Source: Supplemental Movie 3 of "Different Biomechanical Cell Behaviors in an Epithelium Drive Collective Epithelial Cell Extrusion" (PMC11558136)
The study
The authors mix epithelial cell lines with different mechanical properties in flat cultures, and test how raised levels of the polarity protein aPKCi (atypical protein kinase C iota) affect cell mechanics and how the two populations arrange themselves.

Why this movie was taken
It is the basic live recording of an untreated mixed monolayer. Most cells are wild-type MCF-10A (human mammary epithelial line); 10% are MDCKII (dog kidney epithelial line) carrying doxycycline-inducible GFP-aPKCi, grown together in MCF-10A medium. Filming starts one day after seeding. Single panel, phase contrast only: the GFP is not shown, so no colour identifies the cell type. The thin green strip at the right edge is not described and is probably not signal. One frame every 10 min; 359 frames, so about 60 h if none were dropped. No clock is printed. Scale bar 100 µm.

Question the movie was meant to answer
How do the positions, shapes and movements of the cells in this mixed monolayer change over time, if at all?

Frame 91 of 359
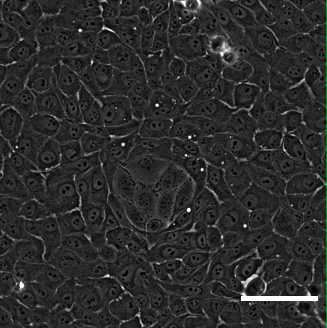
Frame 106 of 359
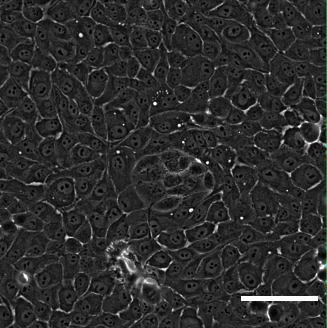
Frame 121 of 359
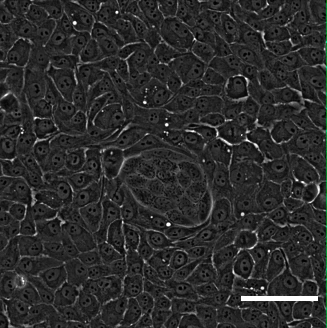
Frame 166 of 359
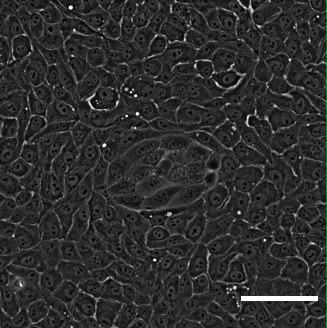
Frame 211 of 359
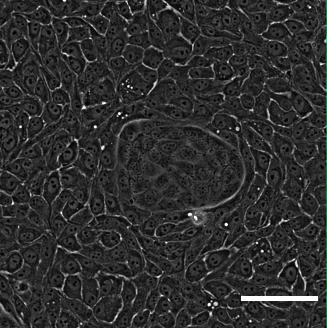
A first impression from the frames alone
MCF-10A cells change from a polygonal cobblestone to elongated, aligned cells as the sheet gets denser. Seen: by frames 72-166 most MCF-10A cells are compact polygons. By about frame 244, and strongly by 318-359, many are spindle-like and lie in aligned bundles, although division has continued. Established: in many epithelia, crowding makes cells rounder and more jammed. Inference: growing islands may strain the sheet enough to keep it in an elongated, unjammed or nematic state, or MCF-10A cells may simply elongate in this medium at high density. The notes describe alignment beside the island, not a change across the sheet.

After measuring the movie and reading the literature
Crowded breast cells lengthen instead of rounding up
Over about 60 hours human breast cells line up strongly beside a growing patch of kidney cells, which was already reported, and lengthen more weakly and patchily farther away, after the sheet has already slowed down.

The decisive control, a pure MCF-10A sheet of the same age, density and magnification, is not in the files: Fig S1B is too small to read and Movie 12's pure reservoir too coarse. Cause is therefore untested.

The first reader said MCF-10A cells elongate and align across the sheet as it becomes denser. Beside the island the change is strong. Local order of cell borders within 50 um doubles, from 0.136 to about 0.28, and borders follow the island edge (0.30 at 8-30 um). The paper already reports this alignment, in its text, Fig 2D and Fig S3B.

Far away the change is weaker. Beyond 100 um from both visible islands, order goes from 0.133 at the start to 0.118 and then 0.156, a rise of 32% from the minimum but 17% from the start; the lower right shows no net rise. Contrast explains only part of it. In shuffled crops, 7 of 12 late far points had an aspect ratio of at least 1.8, against 1 of 12 early and 10 of 12 late near ones. Those late points fall in about three patches, so the statistical test overstates certainty.

Movie 8 repeats the lengthening but complicates its meaning. Far from the island, elongated points go from 0 of 12 to 5 of 12 and back to 1 of 12 while the island shrinks. The sheet starts dense and rounded, so density alone does not set shape, and the reversal favours an island or medium effect more than I first allowed. Against island strain, far borders barely follow the island edge in either movie. Mitomycin-treated cells show no far rise, but that movie ends before the untreated one changes, so it does not discriminate.

The 'unjammed' reading is not supported. Displacement falls from 7.0 to 1.6 um/h by frames 166-210, before far order rises, and stays low. Cells slow first and lengthen later. The nearest work I opened, PMC9577106, found that MCF10A cells arrested by applied compression become more compact, the opposite shape change under a different load.

I conclude that the striking part of the finding is already published, that a small, patchy far lengthening is seen in this movie and transiently in Movie 8, and that whether crowding, neighbouring islands or culture age causes it is open. Segmenting pure and mixed sheets side by side, plotted against distance and density, would decide it.

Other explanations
(a) Whole-sheet strain from several islands (about 25%). For: in Movie 8 far cells shorten again as the island contracts, 5 of 12 to 1 of 12; long cells lie between islands in Movie 4. Against: far order is barely along the edge (0.04 main, 0.01-0.03 Movie 8), and excluding the second island leaves the rise.
(b) Medium, age or start-of-recording effect (about 20%). For: Movie 8 lengthens within about 10-17 h of recording at day 4 from an already dense, rounded sheet. Against: nothing decisive; mitomycin far Q is flat, but that movie ends at frame 209, when the main movie is also still flat, so it does not discriminate.
(c) Contrast artefact (about 5%). For: Movie 9 shows Q can rise without shape change. Against: matched-contrast tests and eye scores.
(d) 'Unjammed' sheet: not supported. Displacement falls to its floor by frames 166-210 and stays low. Shape index was not measurable.

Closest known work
PMC11558136 (source, opened): reports the near alignment and its mitomycin dependence. Left over: weak, patchy far lengthening and its timing after slowing.
PMC9577106 (opened, passages): MCF10A under applied compression of 600-1,200 Pa become immobile and MORE compact, shape index approaching 3.81, while 4T1 cancer cells elongate and move. Same: MCF-10A and arrest. Different: applied load for 12 h, no islands, and the opposite shape change. It also cites the view that dense cells stay mobile if they elongate; here they lengthen while slow.
PMC10505199, PMC11459176, PMC11226658 (search openings only, not opened): density-dependent orientational order in MDCK, simulated nematic order, shape-driven jamming in cell-mimics.

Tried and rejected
Automatic and nucleus-seeded segmentation failed on dense cells, so no shape index. The tangential order in a check came from a library Hessian that gave wrong angles; replaced and validated, and numbers from checks are not used. Movie 9's Q rise not counted: cells long at frame 1, bright cluster distorts normalisation (36). Movie 12 pure reservoir too coarse (11, 32). My first draft said cells lengthen as they slow; a check shows slowing first, and the claim is withdrawn. No repeated frames among those printed.

